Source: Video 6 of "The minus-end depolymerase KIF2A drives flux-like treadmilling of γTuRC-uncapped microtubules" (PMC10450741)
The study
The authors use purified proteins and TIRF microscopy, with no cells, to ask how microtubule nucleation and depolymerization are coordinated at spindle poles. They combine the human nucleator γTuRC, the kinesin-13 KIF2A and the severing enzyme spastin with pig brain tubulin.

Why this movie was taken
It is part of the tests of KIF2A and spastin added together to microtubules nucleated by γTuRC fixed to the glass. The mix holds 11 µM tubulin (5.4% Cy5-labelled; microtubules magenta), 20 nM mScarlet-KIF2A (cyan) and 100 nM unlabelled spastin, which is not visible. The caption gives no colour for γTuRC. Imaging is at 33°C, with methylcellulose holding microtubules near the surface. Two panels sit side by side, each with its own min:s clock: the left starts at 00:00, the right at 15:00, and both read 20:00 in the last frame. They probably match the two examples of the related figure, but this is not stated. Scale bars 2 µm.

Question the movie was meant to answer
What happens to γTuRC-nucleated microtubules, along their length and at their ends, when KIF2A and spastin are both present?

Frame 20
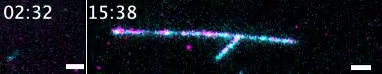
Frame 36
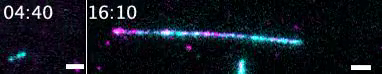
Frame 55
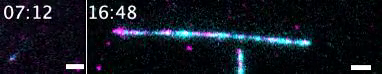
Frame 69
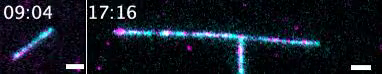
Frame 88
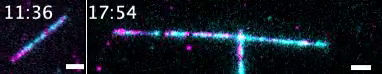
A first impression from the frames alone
A persistent patch rich in KIF2A and tubulin sits beside the future cut site. KIF2A patches mostly rearrange, but one spot bright in both KIF2A and tubulin stays at nearly the same lattice position from about 15:16 to 17:42. The gap at 17:46-17:50 opens just on its base side. Inference: the patch could mark a defect or repair site where spastin removes tubulin, fresh labelled tubulin enters and KIF2A is retained. It could instead be a chance dense stretch of labelled tubulin. If KIF2A marks damage before breakage, the depolymerase would already be in place when the minus end appears.

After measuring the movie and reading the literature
Bright lattice patch beside one microtubule cut
In one of the two breaks in this film, a spot rich in tubulin and the depolymerase KIF2A lay beside the break beforehand, but similar spots occur without the severing enzyme, so it is not shown that the spot marked damage.

Severing enzymes pull tubulin out of a microtubule, and the wound either refills or becomes a break. Did KIF2A and fresh tubulin already mark where this microtubule would break? The tests that would decide it, with labelled spastin, two-colour tubulin and many cuts, cannot be run on these files. A patch rich in both signals preceded 1 of 2 clear cuts in the movie.

That patch is real. From the first frame to 17:48, a stretch about 0.9 µm long, 4.7 µm from the base, was the brightest in both tubulin and KIF2A in the surrounding 10 µm (robust z 2.3 and 2.4). It is not bleed-through, because elsewhere each signal is bright without the other. A gap opened on its base side at 17:46-17:48.

Before the break, tubulin fell on the gap side (88 to 62) and rose late in the patch (127 to 158), but other bands on the same lattice rose or fell too. The patch also moved about 0.22 µm towards the plus end while other features moved less or backwards. Within 2-4 s of the break both its signals roughly halved, and ordinary lattice signal remained for about 20 s. Repair could explain the first changes; an overlapping filament, or an end lifting from the glass, could explain the halving. None is shown.

The link to cutting is weak. In the second cut, in the left panel, the lattice broke in a tubulin-poor valley with a lasting KIF2A stripe about 0.8 µm beyond, but no tubulin patch. On the long microtubule a second lasting KIF2A stripe did not become a cut. Depending on threshold, 16-47% of lattice positions lie within 0.6 µm of a peak. Among 9 usable windows without spastin, 3 reach the patch's tubulin contrast and 3 its KIF2A contrast; one further window equals or exceeds its KIF2A persistence by two of three measures. In favour of something special, the patch tops both channels at once and its mean KIF2A rank exceeds all controls, which were imaged differently.

Fig. 5 B shows both microtubules, and its kymograph plots the stripe ending at the severing mark. The passages read do not discuss it, but propose damage as an entry point for KIF2A. Fig. S4 C averages whole filaments. Spastin-driven tubulin exchange is established.

My reading: observation confirmed, cause untested. Chance beside ordinary patchiness 0.45, extra material 0.25, repair site 0.20, glass contact 0.07, artefact 0.03.

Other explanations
Separate probabilities, summing to 1 with 0.45 above.
1. Extra tubulin material or a short overlapping filament: 0.25. For: about twofold tubulin, slow shift of both edges towards the plus end, both signals halve in 2-4 s at the cut while ordinary lattice signal stays. Against: no second filament or transverse broadening resolved (5 px at the patch and at another speckle).
2. Damage and repair site holding KIF2A: 0.20. For: one-sided loss and gain before the cut; spastin exchange is established; the source proposes damage as a KIF2A entry point. Against: patch present from frame 1; cut beside, not in, the patch; second KIF2A stripe uncut; other cut had no tubulin patch; persistent KIF2A without spastin; after the gap refilled, the region broke or shrank again near frame 119 with tubulin there only 0.71 of lattice level, although KIF2A was 1.43.
3. Closer contact with the glass (TIRF height): 0.07. For: both channels dim together. Against: the patch moves relative to other features.
4. Bleed-through, compression or drift: 0.03. Against: channel dissociation, drift correction, no repeated frames.

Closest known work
Nearest opened: PMC10450741 (source, passages read). Same microtubule plotted and the same general idea, that severase damage gives KIF2A an entry point. Left as new: only the description of one patch, its small shift and its halving at the cut.
PMC13229199 (opened, passages): spastin extracts tubulin and GTP-tubulin refills nanodamage that may or may not become a cut; no KIF2A.
PMC7280784 (opened, passages): damaged lattices regain tubulin, CLASP helps; no kinesin-13.
PMC8798045 (opened, one passage): SSNA1 detects spastin-induced damage and inhibits spastin; protective, not a depolymerase.
PMC12629592 (abstract in search only): MCAK prefers GTPγS lattice and growing-end regions; not damage.
Six searches found no paper in which a kinesin-13 patch predicts a cut.

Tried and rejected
Bleed-through: channels dissociate. Drift: other features move less or backwards. Repeated frames: none. General link of KIF2A to tubulin density: r 0.41, only 0.21 without the patch. Second gap near x 189: never empty in the test. V3b bright two-channel stripes: crossings, excluded. V3c: contrast ratios discarded because background subtraction gave negative medians, but its correlation (0.93) and ranks do not depend on background and are counted against uniqueness; a bright area near x 100 may contribute. V5: fixed glass spots under the lattice. V7 windows contain spastin and give lower KIF2A contrast (1.14, 1.04). V4: opened, not measured.

